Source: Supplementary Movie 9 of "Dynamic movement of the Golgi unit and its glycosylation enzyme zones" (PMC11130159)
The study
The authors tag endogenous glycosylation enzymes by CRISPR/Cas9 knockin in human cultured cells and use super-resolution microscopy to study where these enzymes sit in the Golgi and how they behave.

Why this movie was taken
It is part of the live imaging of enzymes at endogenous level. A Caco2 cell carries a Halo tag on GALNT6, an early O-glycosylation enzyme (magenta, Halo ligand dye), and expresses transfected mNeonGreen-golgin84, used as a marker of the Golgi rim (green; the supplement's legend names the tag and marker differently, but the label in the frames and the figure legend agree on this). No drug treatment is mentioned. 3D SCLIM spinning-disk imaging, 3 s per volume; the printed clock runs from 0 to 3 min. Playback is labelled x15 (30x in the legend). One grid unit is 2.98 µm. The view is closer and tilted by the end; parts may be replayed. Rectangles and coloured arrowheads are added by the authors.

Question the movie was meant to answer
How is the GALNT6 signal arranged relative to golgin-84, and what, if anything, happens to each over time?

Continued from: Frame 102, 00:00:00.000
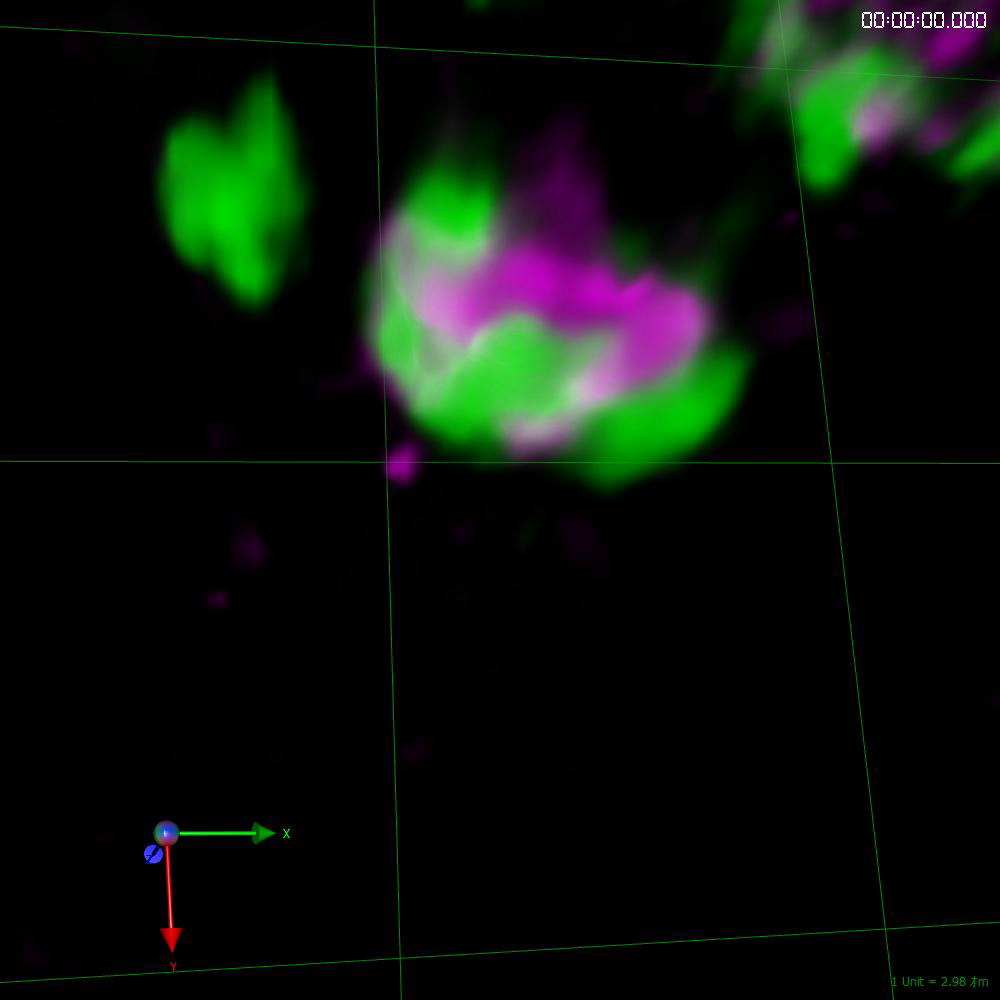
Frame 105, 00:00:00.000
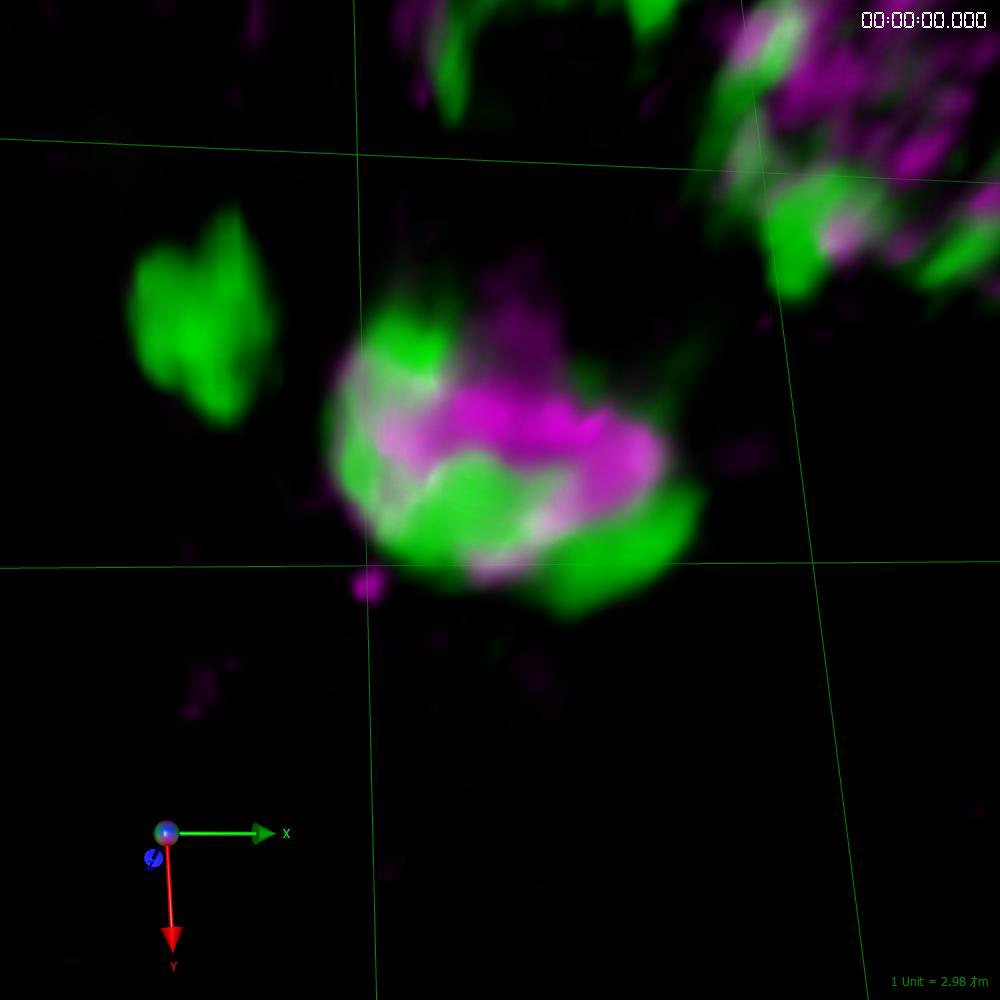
The Golgi has not changed, because the clock is still at zero and only the viewpoint shifts. The same moment at nearly the same angle adds no evidence about dynamics, but GALNT6 still sits in the mouth of the lobed golgin-84 cup, with overlap mainly where the two meet.

A dimmer GALNT6 extension rises from the core through the open side of the cup, between golgin-84 lobes. It could be a thinner, enzyme-poor part of the cisternae, but golgin-84 has similar faint tails, so axial blur is at least as likely.

More of the large neighbouring Golgi unit is now in view. It holds many GALNT6 patches beside golgin-84 lobes along its near edge, so the adjacent-domain arrangement is not peculiar to the oval unit. Its enzyme is more broken up than the oval unit's core, suggesting that units differ in how their enzyme zones are organised. The small GALNT6 spot outside the oval unit remains separate from it at this angle, but whether it is a carrier is still unknown.

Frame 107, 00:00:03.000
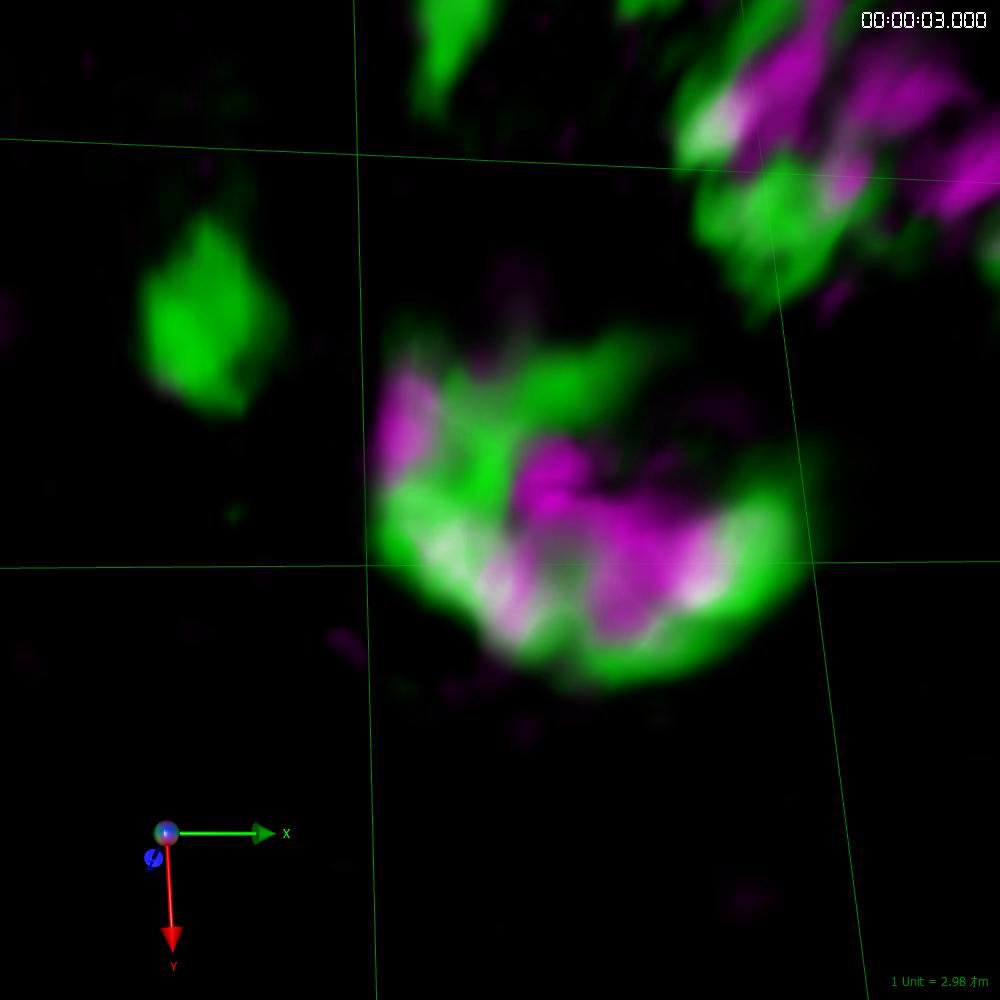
The oval Golgi unit changes greatly within a single 3 s step, and because the viewpoint is now fixed, this is real remodelling or turning of the unit. It shifts roughly 0.4 µm while the neighbouring golgin-84 body hardly moves, so the cell or stage did not simply drift. Its far flank moves more than its near flank, so the unit also widens or rotates.

The broad GALNT6 core becomes a knot, a larger patch and a separate patch on the flank nearest the golgin-84 body, with a golgin-84 arm between that flank and the knot. The front golgin-84 lobe is gone, and GALNT6 lies in its place. Rotation of a folded stack could expose this pattern, probably along with lateral flow of enzyme within cisternae. The unit's total GALNT6 signal hardly changes, so it becomes patchy here without bleaching.

The bright GALNT6 spot outside the unit is gone; a fainter streak roughly 0.25 µm away could be the same carrier, but its identity is uncertain.

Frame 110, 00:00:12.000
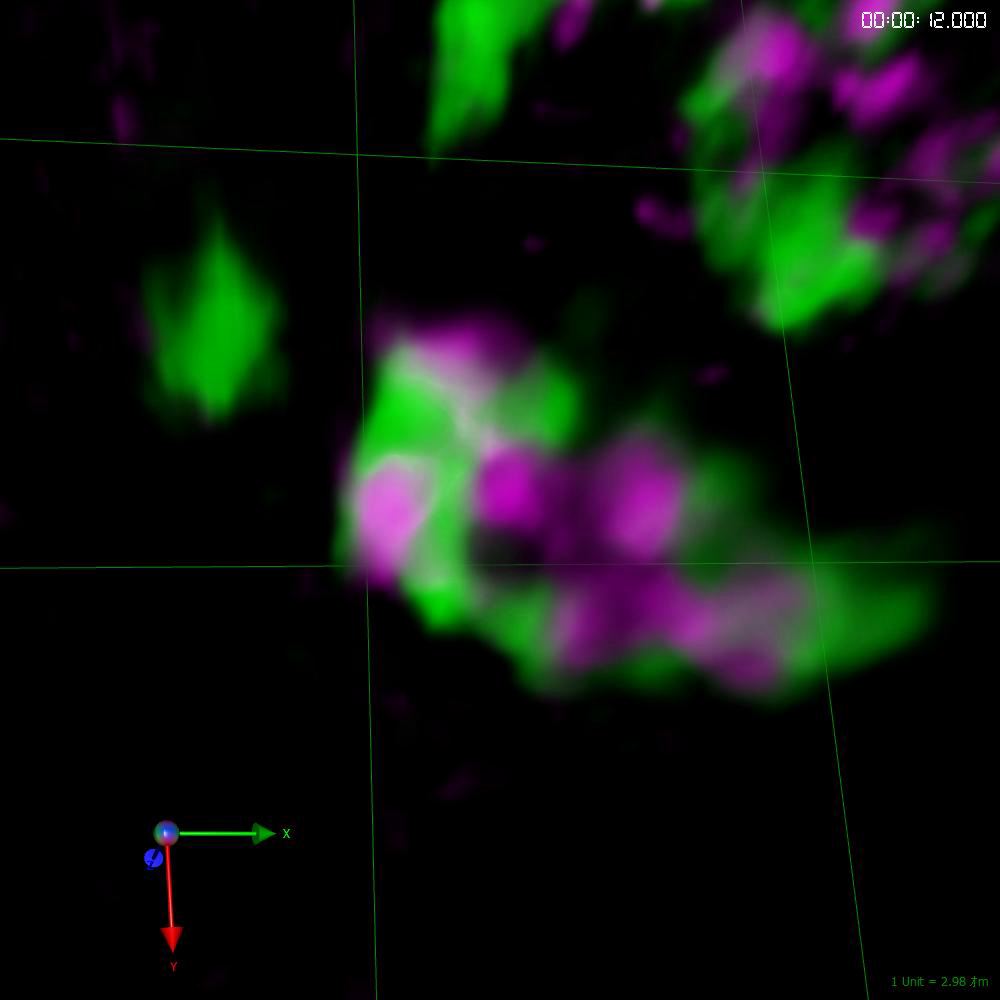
The oval Golgi unit unbends and stretches over 9 s. It goes from a compact cup to a strip about a third longer, mostly because the end away from the golgin-84 body extends by roughly 0.5 µm. The golgin-84 body barely moves and still shows no clear GALNT6, so the pull or turn is local. Microtubule motors drawing out one end could do this, but a curved stack rotating is an alternative.

GALNT6 regroups at each step. It forms a continuous core beside a golgin-84 loop enclosing GALNT6 spots at 0:06, then two broad masses at 0:09, then several knots around a darker gap at 0:12. Joining and splitting this fast fits enzyme moving within connected cisternae whose shape also changes. Bleaching alone would not make the patches merge and brighten first. Golgin-84 keeps the ends and borders, drawing into a tapered tip at the extending end, with overlap at contacts.

A small curved GALNT6 structure without clear golgin-84 lies beside the large unit at 0:12, possibly a carrier or tubule.

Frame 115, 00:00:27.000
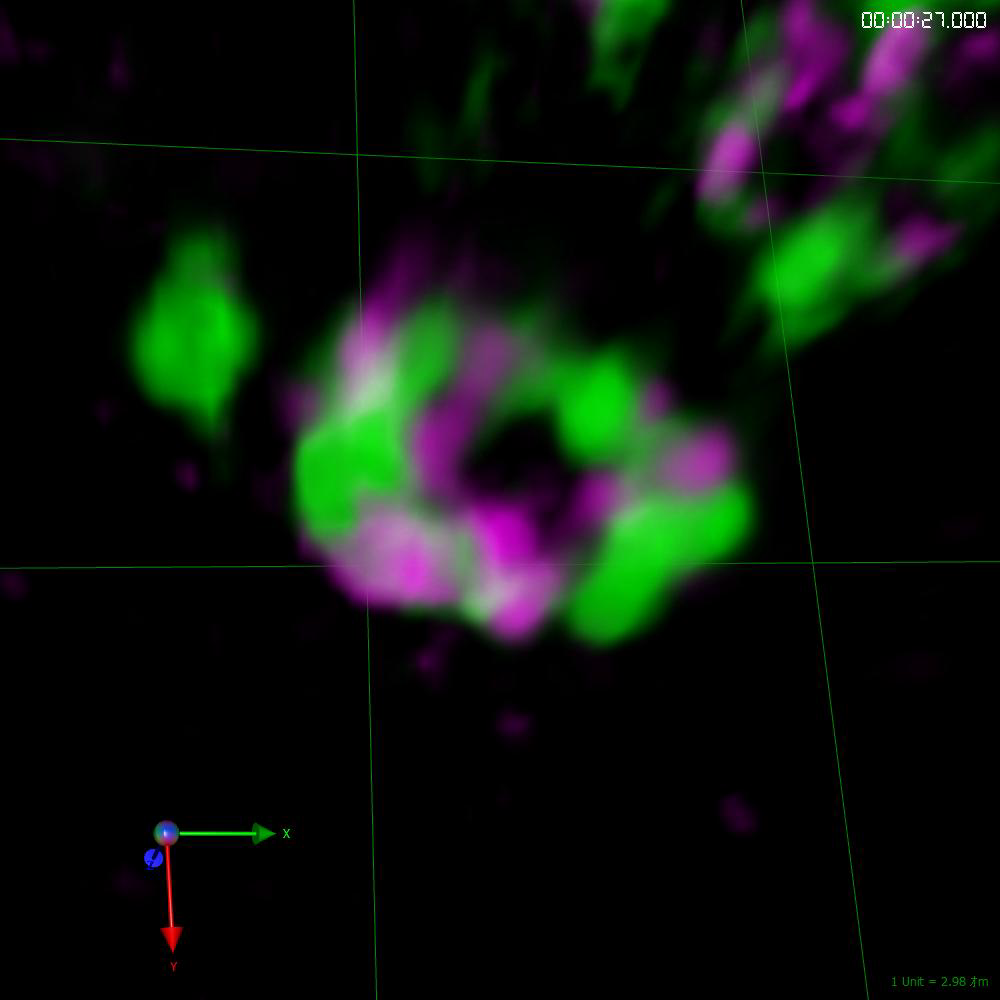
The oval Golgi unit recoils and closes into a ring, so its earlier extension was reversible. Until 0:18 it stays elongated while GALNT6 gathers from scattered patches into one bright mass nearly 1 µm wide, which splits again by 0:21. Gain followed by loss within 6 s argues for enzyme moving and concentrating in connected cisternae, or for the stack turning broadside, rather than bleaching or new synthesis.

At 0:21 the golgin-84-rich end is nearly pinched off, with a GALNT6 spot beyond it. Fission does not follow: the end returns by 0:24 and the unit shortens from nearly 3 to about 2.4 µm by 0:27. Membrane tension, or release by a motor, could drive the recoil. The GALNT6 spot fades and is lost.

The final ring has a dark centre with GALNT6 along much of its inner side and golgin-84 in outer lobes, although the two also alternate around it. This suggests a curled ribbon or a stack with a central gap, so golgin-84 need not simply encircle an enzyme-filled core.

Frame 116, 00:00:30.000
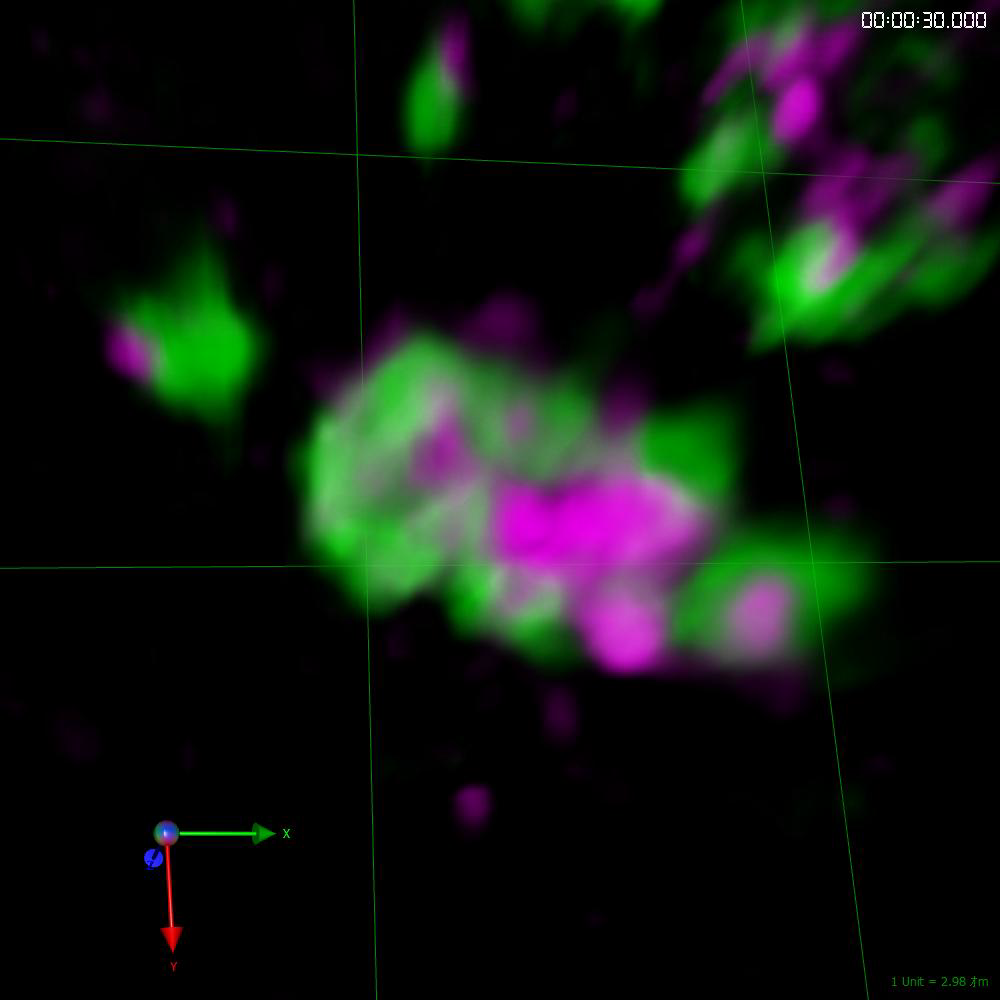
The oval Golgi unit opens out of its ring within 3 s and stretches again, its far end moving about 0.5 µm while the opposite end stays put. Extension and recoil therefore alternate, as expected if motor pull and membrane tension compete, though turning of a curled stack could contribute.

GALNT6 now fills the former gap as one bright mass about 1 µm long, while the patches on the other half fade into a golgin-84 loop with a weak GALNT6 centre. New synthesis is far too slow for this. Lateral diffusion in Golgi membranes could cover the distance but would not by itself concentrate enzyme, so the cisternae probably also closed up or tilted. At the extending end, golgin-84 hoods a separate GALNT6 patch.

The neighbouring golgin-84 body gains a GALNT6 spot about 0.2 µm across on its outer edge, perhaps a docked or passing carrier; its lack of enzyme is thus not constant. A faint beaded GALNT6 strand without clear golgin-84 points from the large unit toward the oval one, possibly a tubule, but does not visibly connect them.

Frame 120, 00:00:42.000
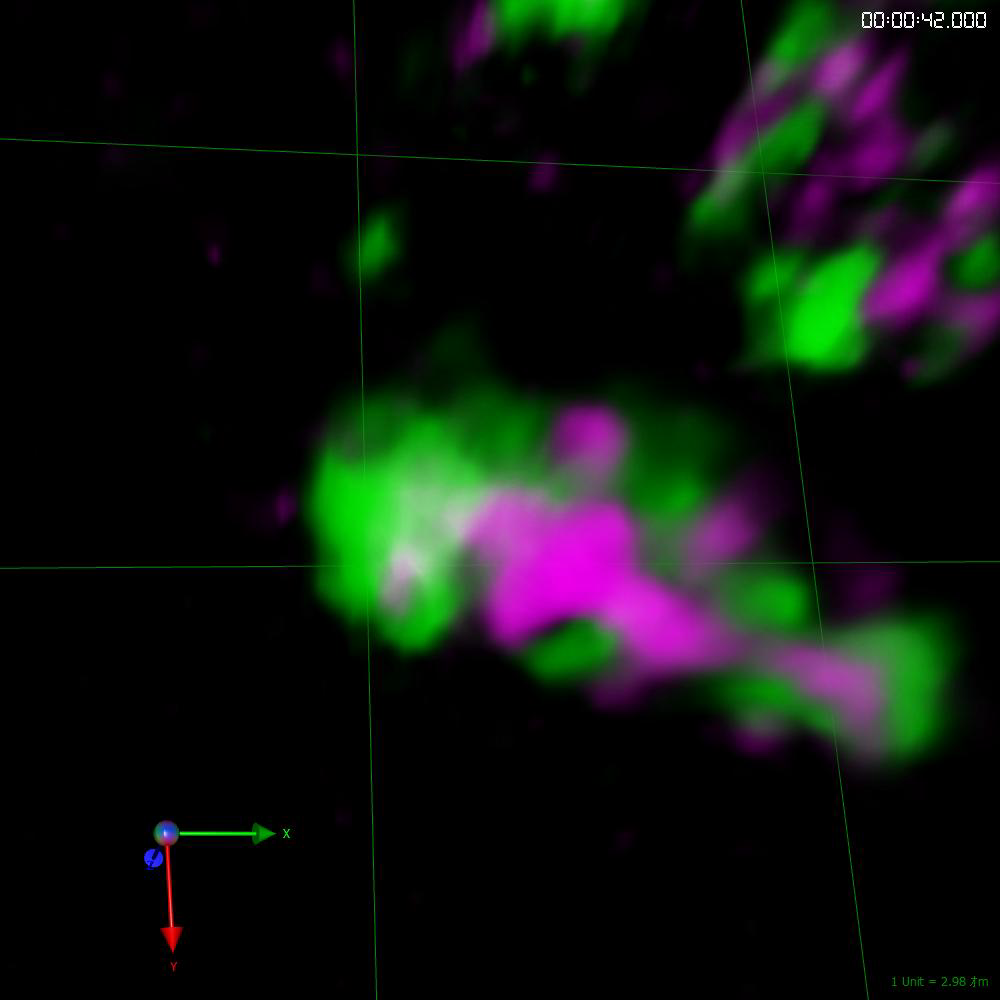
The oval Golgi unit nearly pinches, then shows GALNT6 through its narrow neck, so the far end probably stayed connected, although rapid re-fusion is possible. The enzyme mass opens around a darker gap at 0:33 and spreads into several lobes at 0:36. By 0:39 it is a compact two-lobed core, with the golgin-84-rich end joined by little more than a faint golgin-84 link. At 0:42 a tapering GALNT6 strand runs from core to tip, where golgin-84 forms a cap, and the unit spans about 3 µm, half as long again as at the start. Stretching by a motor at the tip, with enzyme entering the drawn-out membrane, would fit; turning of the stack could also reveal the strand.

The neighbouring golgin-84 body largely loses its GALNT6 spot by 0:33, favouring a passing carrier over lasting uptake. It then moves about 1.2 µm by 0:36, roughly 0.4 µm/s and so motor-like, and is out of view by 0:39. The beaded GALNT6 strand near the large unit is also gone by 0:33, so it formed no lasting bridge.

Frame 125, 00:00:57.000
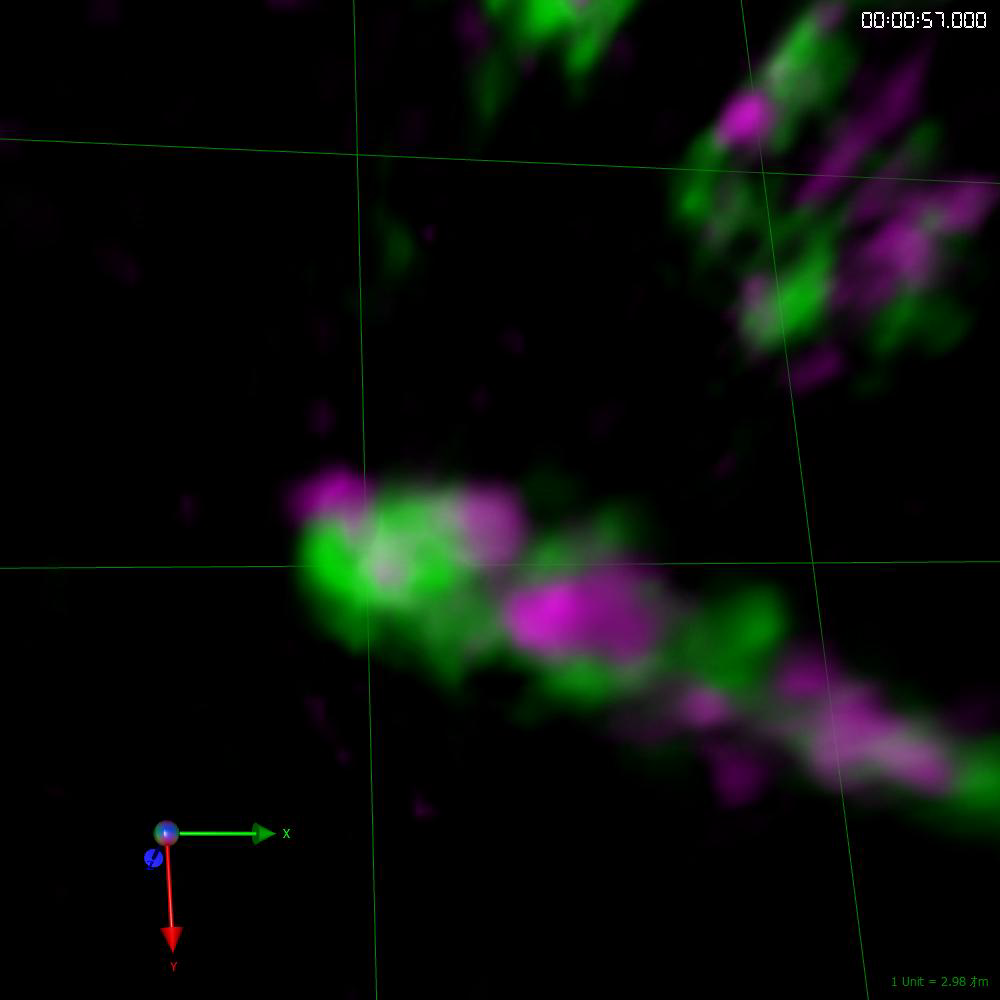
The oval Golgi unit is drawn out into a thinner, beaded ribbon, and its single GALNT6 core breaks up along it. It shortens slightly at 0:45, with its far end again joined only faintly, then extends by at least 0.6 µm by 0:48 and stays stretched beyond the view, so this extension outlasts the earlier quick recoils. A motor at the tip could hold it, although turning edge-on would also narrow the unit.

GALNT6 curls around a small golgin-84 spot at 0:48, runs along one edge at 0:51, and by 0:57 forms separate patches alternating with golgin-84. The distal arm, mostly golgin-84 at 0:54, then contains GALNT6 patches. Membrane diffusion could carry enzyme that far in 3 s, supporting a continuous connection, but tilting could also expose it.

GALNT6 also appears at the outer edge of the golgin-84-rich near end, so golgin-84 does not always enclose the enzyme. The weaker core fits spreading, with bleaching possibly contributing.

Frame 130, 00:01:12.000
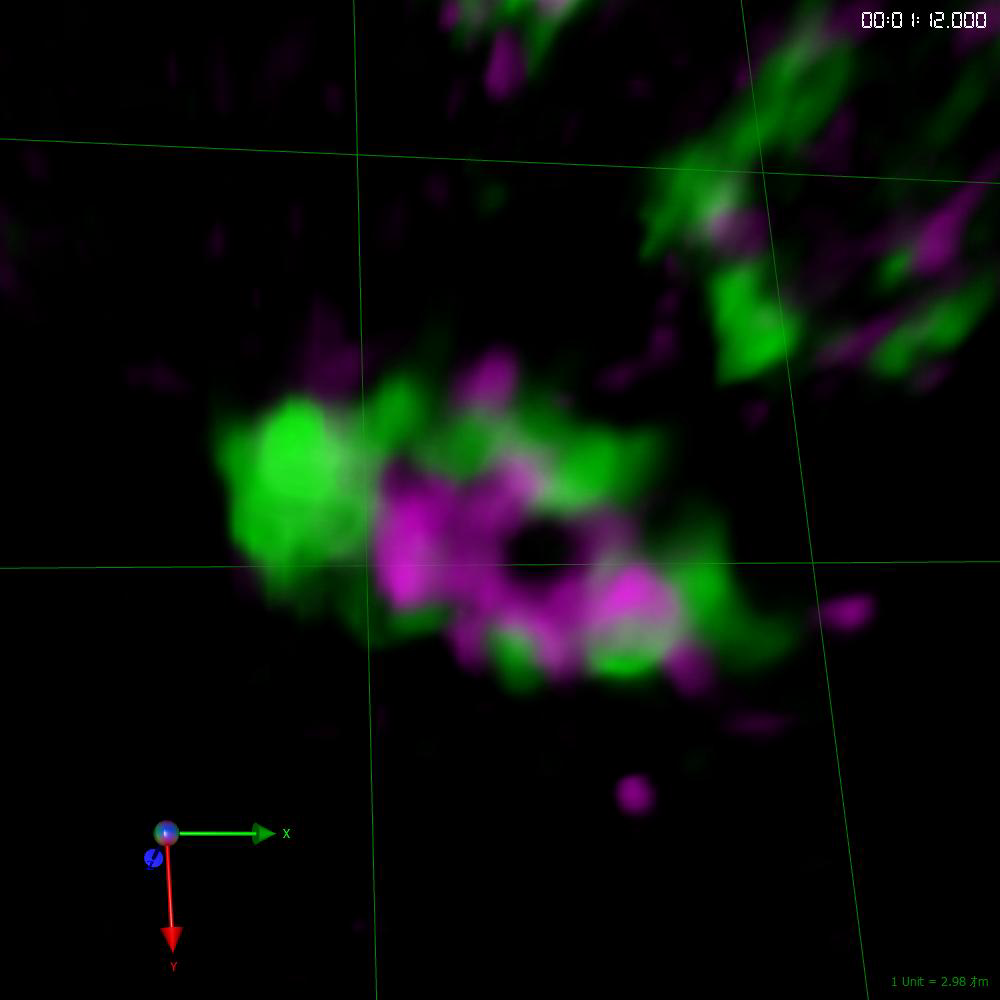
The oval Golgi unit loses its long extension abruptly. Its distal arm still reaches beyond the view at 1:09, but by 1:12 the unit is a broad body about 2.8 µm long. The arm's end has withdrawn by about 1 µm or more in 3 s, as if a motor let go and membrane tension pulled it back. The arm could instead have broken off and left the view; two small GALNT6 spots nearby may be fragments or carriers.

Before this, GALNT6 forms loops around golgin-84, and at 1:03 the golgin-84-rich near end is almost separate. At 1:06 a GALNT6-bearing bead on the arm is joined to the body only faintly, so the arm was already thin. By 1:09 GALNT6 overlaps the near end strongly while the arm is mostly golgin-84, but at 1:12 the end holds little enzyme again. Exchange through connected cisternae or turning could do this.

GALNT6 now rings a gap about 0.3 µm wide, with golgin-84 lobes mostly outside. A curled ribbon or a perforated stack would fit. The core is compact again but weaker than at 0:42, so regrouping is clear while bleaching can still explain part of the fading.

